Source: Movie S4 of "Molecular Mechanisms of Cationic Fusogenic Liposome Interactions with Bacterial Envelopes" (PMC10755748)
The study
The authors use super-resolution and single-particle fluorescence microscopy to examine how positively charged liposomes interact with model lipid bilayers and with Gram-negative (Escherichia coli) and Gram-positive (Bacillus subtilis) bacteria.

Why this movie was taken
It is one of several recordings of single liposomes with single living E. coli BL21 cells. The bacteria express GFP in the cytoplasm and are fixed in place on a poly-L-lysine-coated glass coverslip; liposomes are then added. The liposomes are made of DOPE and the positively charged lipid DOTAP (1:1), plus the fluorescent lipid Rh-PE, which reports where liposome lipid is. Imaging is by highly inclined light-sheet illumination (HILO). The file is one small greyscale panel, 26 by 21 pixels, 427 frames; the signal is probably Rh-PE, but no label confirms the channel. The listed scale bar is 1 µm, though it may not be visible. Frame interval and total duration are not given.

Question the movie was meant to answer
Where is the labelled liposome lipid relative to the bacterium, and does its brightness or distribution change over time, and if so how?

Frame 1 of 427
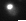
A single cationic liposome appears to be docked at or near one end of an *E. coli* cell, with most of its lipid still packed together: the presumed Rh-PE signal forms one compact, saturated spot beside a much fainter, rod-like glow that probably marks the cell body. The spot is blurred by diffraction, so its width does not give the liposome's true size.

The bacterium's envelope has an outer membrane with lipopolysaccharide on its outer face, a thin peptidoglycan wall and an inner membrane around the cytoplasm. Phosphates on the lipopolysaccharide make the surface negative, so DOTAP should hold the liposome there electrostatically. DOPE, a cone-shaped lipid, favours the strongly curved intermediates of membrane fusion. The experiment asks whether the liposome merely stays attached, detaches, or merges with the outer membrane. Merging should drain Rh-PE from the spot into the envelope, although Rh-PE tracks lipid only and cannot show whether contents enter the cell.

The faint glow along the cell might be lipid already transferred, but GFP bleed-through, autofluorescence or out-of-focus light could also explain it. One frame cannot separate these, nor show whether the liposome is bound stably or how long ago it arrived.

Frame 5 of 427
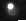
The liposome stays bound at the pole but is not rigidly fixed there: it shifts by roughly 0.1 µm, mostly over the first couple of frames, then holds still. The cell's glow does not simply follow it. The flank next to the liposome broadens, while the lit far end lengthens slightly and leans the opposite way. The cell has therefore probably pivoted or rocked on its coating, although the liposome could also have rolled or slid around the curved pole. Many weak DOTAP–phosphate contacts would permit such small movements without detachment.

The flank and the far end both brighten by about a third, and the interior by less. Because the liposome did not move toward them, its blur does not readily explain the gain. This could be an early flow of Rh-PE into the outer membrane, but a tilt that brings that side of the cell into focus would look the same. The liposome still holds most of the lipid in one compact spot, so there is no sign of wholesale merging. Because that spot is saturated, a modest loss of lipid would go unnoticed.

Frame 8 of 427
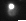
The liposome is still attached to the pole and has started moving again, so the pause in the last note was only brief. It steps sideways across the cell end by just under 0.1 µm, mostly in the first interval. The lit far end shifts slightly the opposite way and extends a little farther from the liposome. This fits a loosely anchored cell pivoting or tilting on its poly-L-lysine contacts, although the liposome sliding over the lipopolysaccharide, with DOTAP–phosphate contacts breaking and re-forming, remains possible.

The cell's glow keeps rising, by about a quarter at the far end and about a tenth along the flank and in the interior. The flank beside the liposome is now brighter than the interior, but the far end is not clearly so. A rim would favour Rh-PE in the envelope over GFP bleed-through, since cytoplasmic GFP should fill the interior, so the partial rim is a hint rather than proof of lipid transfer. The liposome remains compact and saturated; its slightly narrower outline is within frame-to-frame variation and does not show lipid loss.

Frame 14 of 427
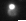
The liposome stays attached but creeps across the pole, away from the brighter flank and slightly toward the cell body. It covers roughly 0.05 µm in each direction, gradually rather than in a step. The flank beside it holds its place, but the lit far end now spreads by 0.05–0.1 µm to the same side as the liposome moves. Because liposome and far end shift together, a tilt or turn of the loosely held *E. coli* cell explains the motion at least as well as the liposome rolling or sliding on the lipopolysaccharide.

The flank beside the liposome brightens by about a sixth, although the liposome has moved away from it. Blur from the liposome should have weakened there, so this supports a real source on the cell, possibly Rh-PE in the outer membrane. The far end and interior gain less, so the contrast of the flank against the interior grows, while the rest of the rim remains tentative. The liposome remains compact and saturated, with no sign of collapse or full merging.

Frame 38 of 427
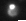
Liposome lipid is now probably passing into the *E. coli* envelope while the liposome stays docked at the pole. The flank beside the liposome brightens first, by about a quarter, and levels off around the middle of the interval. The far end follows with a gain of about a half, mostly in the middle of the interval, and levels off shortly before its end. Together they form a crescent around a dimmer middle, which strengthens the once-tentative rim. The interior brightens too, as labelled membrane above and below the focal plane would make it. Steady GFP bleed-through would not rise in this order, and bleaching would dim the cell, so neither explains this well.

The liposome's saturated outline shrinks slightly, as expected if it is losing lipid, but a focus change or small tilt could sharpen both structures. Gradual transfer without collapse suggests a restricted connection or partial fusion (hemifusion) rather than abrupt full merging. The opposite flank stays dimmer, perhaps because the cell is tilted, or because lipid mixes slowly into the outer leaflet, where lipopolysaccharide is itself nearly immobile in *E. coli* (PMC13043748). The signal cannot tell outer from inner membrane.

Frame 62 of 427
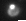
Liposome lipid now seems to reach the *E. coli* flank that had stayed dim. The glow strengthens first at the far end of that flank. It then extends back toward the liposome, mostly in the second half of the interval, while the first flank keeps its brightness. This order fits Rh-PE spreading around the envelope from a liposome that is still supplying it. The late side has so far only reached about the brightness of the interior, so it is not yet a distinct rim, and the stretch between it and the liposome remains dimmer. The liposome stays docked, and its saturated outline shrinks further, consistent with gradual loss rather than collapse.

The newly lit side also lies roughly 0.2 µm farther out, and most of that outward change comes in the second half. A faint halo was already there, so that membrane was probably present but poorly labelled, though the cell rolling or tilting could also expose it. The outline now looks nearly round, so the earlier "rod-like" reading was too confident: the cell may be strongly tilted, making "pole" and "far end" provisional.

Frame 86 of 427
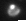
Liposome lipid probably continues to build up in the *E. coli* envelope, now mostly on the flank that labelled late. That flank becomes a distinct bright band, and its brightest stretch creeps roughly 0.2 µm along and outward, ending at a sharp corner. The flank that lit first holds its level, so the late one now looks brighter. The envelope between the liposome and the bright corner stays dim.

Diffusion from the docked liposome should even out Rh-PE, not leave a more remote region brightest. The cell is therefore probably also tilting or rolling, bringing that membrane into focus or turning it edge-on so more label overlaps. In another recording from the same study, the far half of a labelled cell appears as a blurred patch and then sharpens, as a cell settling onto the glass would. Uneven lipid mixing into the lipopolysaccharide-rich surface could contribute here. The outline becomes less round and more lopsided, which favours reorientation.

The liposome hardly moves, and its saturated area shrinks further, compatible with continued lipid loss or bleaching.

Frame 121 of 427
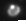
Liposome lipid probably continues to enter the *E. coli* envelope, now labelling much of the stretch that had stayed dim between the late flank and the docked liposome. The bright band on that flank lengthens by about two pixels (roughly 0.2 µm) back toward the liposome. It advances unevenly and is clearest at the end, when the former corner rounds into a smooth arc. The first flank holds its brightness and the interior stays darker, so the label still looks like an envelope, though the arc remains faint next to the liposome.

The liposome stays put while its saturated core shrinks, most clearly late in the interval. Loss from the liposome alongside gain on the cell fits lipid transfer better than bleaching alone, which adds no signal elsewhere. Continued tilting could still bring more membrane into focus.

The outline is now a slanted oval with the liposome on one of its longer sides, so my earlier placement at a pole may be wrong.

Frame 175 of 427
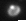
The liposome remains joined or bound to the *E. coli* envelope, but net redistribution of lipid has become slow. Its saturated core shrinks gradually through about the first four-fifths of the interval, then holds. The dim stretch of envelope between the liposome and the late-labelled flank fills in slightly, early on, and the late flank gains a few per cent; after that the cell as a whole gains nothing. Bleaching alone should dim liposome and envelope together, so a steady envelope beside a fading liposome still favours some transfer, perhaps with fresh Rh-PE offsetting bleaching.

Within the first few frames the liposome also makes a quick step of about 0.05 µm along and into the cell, while the edges of the cell stay put. It has therefore shifted on the membrane rather than been carried by the cell, perhaps by rolling, or by settling closer as the contact widens; its brightness does not drop with the step.

The cell outline now barely changes, so tilting has probably largely stopped. Even so, the late flank stays brightest. A lasting asymmetry suggests that more membrane overlaps there in projection, or that lipid mixes unevenly, rather than a spreading front still passing through. The liposome remains a distinct spot, so partial fusion or a restricted connection still fits better than full, rapid merging.

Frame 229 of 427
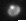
Net lipid transfer into the *E. coli* envelope has become too small to see. Early in the interval the docked liposome, both flanks and the interior all brighten together by about 4–5%, then all fade together by about 7%. They end slightly below where they began, with the liposome's peak just under saturation. Exchange between liposome and envelope would move them in opposite directions. A change shared by every part instead points to illumination or focus for the brief rise, with bleaching probably contributing to the lasting loss. The stretch between the liposome and the late-labelled flank follows the same course and does not fill in further. A small continuing trickle of Rh-PE, hidden by these changes, remains possible.

The liposome neither moves appreciably nor flattens into the membrane, and the cell outline and brighter late flank persist. The liposome therefore seems stably bound with much of its lipid retained, which would fit a stalled hemifusion or a narrow connection. With saturation now nearly gone, further losses from the liposome should be easier to see.

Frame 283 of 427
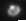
The liposome and the *E. coli* envelope now seem close to a plateau, with little net lipid moving between them. The docked liposome fluctuates by a few per cent from frame to frame and ends within about 1% of where it began, so the lower level reached in the last interval persists but does not deepen noticeably. Both flanks hold their brightness, the late-labelled one stays brightest, and the stretch between it and the liposome varies without a clear trend.

Bleaching is slow over this span, unless a small supply of Rh-PE happens to offset it in the envelope. The liposome remains compact and fixed in place, so it has neither detached nor flattened into the envelope. A stalled hemifusion could explain this: only the outer leaflet's lipid would mix, leaving the inner leaflet's Rh-PE behind. A closed-off connection after partial transfer would look the same, and this signal cannot separate the leaflets.

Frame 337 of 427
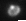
The plateau holds: the docked liposome and the *E. coli* envelope exchange little or no net lipid over this interval. The liposome, both flanks and the interior brighten together by 1–3% near the middle, then fall together to about 2% below their starting levels. Because they change in step, this looks like illumination, focus or slow bleaching rather than lipid passing between them. The late-labelled flank remains brightest, and the dim patches inside the cell shift from frame to frame without filling in. The liposome also stays in place, so its attachment is stable.

A freely open connection should keep draining lipid until its density evens out, so the lasting contrast suggests that the remaining Rh-PE is cut off, as in a stalled hemifusion or a resealed contact. Alternatively, liposome and envelope may already be continuous and near equilibrium, with the liposome bright because its curved membrane packs much area into one blurred spot. Brightness that changes in parallel cannot decide between these. It does show that bleaching is minor here, unless continued supply happens to balance it in the envelope.

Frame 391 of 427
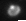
The system stays at its plateau: the docked liposome and the *E. coli* envelope show no net lipid exchange beyond flicker. The liposome is brightest early, dips slightly toward the end and recovers to about its starting level, without moving or flattening. The late-labelled flank remains the brightest part of the envelope, and the dim patches inside the cell change shape without a trend.

The persistence of this pattern argues against slow, steady drainage through an open connection, and still fits stalled hemifusion, a resealed contact or a near-equilibrium junction. The interior stays dimmer than the rim but well above background. Labelled envelope above and below the focal plane would give that glow, as would some GFP bleed-through, so it is not evidence that lipid has entered the cytoplasm. Lasting unevenness around the rim is more likely due to cell tilt or restricted lipid mixing than to a front still spreading.

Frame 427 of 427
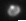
The movie ends on the same plateau: the liposome stays docked on the *E. coli* cell, and no net lipid exchange is visible between them. Small changes in the liposome's peak, the rim and the dark interior patch come and go within normal flicker. The late-labelled flank stays brightest, and the interior stays darker than the rim.

Over the whole recording, the envelope gained label from the first frames while the liposome dimmed, and then exchange stopped. In roughly the second half, liposome, rim and interior lost about 5% together, as slow bleaching or drifting illumination would cause. The liposome's brightness, estimated from its unsaturated edge, fell by about half after frame 14. The cell's gain is about the size of that loss or somewhat larger, and no second liposome is seen landing. One liposome can therefore account for most of the label, although others out of focus or already fused could have added some, especially on the remote bright flank. Partial lipid mixing that stalled or resealed remains the best fit, with near-equilibrium across a continuous membrane still possible. Rh-PE can also self-quench when crowded, so brightness may not measure lipid amount directly. Nothing here shows rupture, detachment or delivery of contents into the cytoplasm.

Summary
A cationic DOPE/DOTAP liposome sits on one *E. coli* cell, probably held by DOTAP's attraction to lipopolysaccharide phosphates, and appears to share part of its lipid with the envelope. No frame interval is given, so times are frame numbers. At frame 1 the presumed Rh-PE is nearly all in one saturated spot beside a faint cell. The liposome shifts roughly 0.2 µm by frame 14, probably partly because the cell itself turns or tilts, and then only creeps, apart from one quick step of about 0.05 µm near frame 124. The cell brightens from the first frames until about frame 130: first the flank beside the liposome (level by about frame 26), then the far end (by about 35), then the opposite flank (about 50 to 100), and last the stretch leading back to the liposome (to about 125). Meanwhile the liposome dims. Transfer is slow by about frame 175, and after about frame 215 liposome, rim and interior only fade together, by about 5%. The liposome never detaches or vanishes into the envelope. Partial lipid mixing that stalled, such as arrested hemifusion or a resealed contact, fits best; near-equilibrium across a continuous membrane remains possible. Cell tilting probably shaped some of the pattern.

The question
The movie answers this partly. Liposome lipid starts concentrated in the docked spot (frame 1), appears along the near flank (frames 5 to 14), and outlines most of the cell as an uneven rim with a darker interior (frame 121). The liposome dims while the cell gains signal, then the distribution stays nearly constant (frames 283 and 427), with the spot still brightest. Estimated from its unsaturated edge, the liposome loses roughly half its brightness after frame 14, and the summed signal of liposome and cell stays within about 12% of its frame-14 value. This supports gradual, incomplete transfer to the envelope. The channel is unconfirmed, early saturation makes the first liposome values extrapolations, and tilt, focus, self-quenching or other liposomes could contribute. The movie cannot separate outer from inner membrane or show delivery of contents.

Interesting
1. The liposome keeps a bright, compact remnant, about half its frame-14 brightness, after the envelope stops gaining label. Hemifusion limited to the outer leaflet would leave about that much, but so could a resealed contact. Confidence is moderate for the plateau, low for the mechanism. Bleaching the remnant and watching for recovery would test connection; NBD-lipid with dithionite and a content dye would test leaflet and pore.

2. The flank away from the liposome labels late yet ends about a quarter brighter than the flank that labelled first. Simple diffusion from the liposome would not do this. Overlapping membrane in a tilted cell, patchy lipid mixing or a second liposome could explain it; in another recording from the study, one half of a cell sharpens from a blur, as a settling cell would. The asymmetry is clear; its cause is not. Z-stacks with an independent envelope marker, and photobleaching on the rim, would separate these.

3. The near flank gains about 70% by frame 14, while the liposome is still moving, so apparent lipid gain does not have to wait for the liposome to stop. The later step near frame 124 occurs while the cell edges stay put, without a drop in liposome brightness. Either could reflect a changing contact or simple rolling. Confidence is low from one cell. Tracking many liposomes against a cell marker, with varied DOTAP or DOPE content and lipopolysaccharide mutants, would test whether motion and transfer are linked.

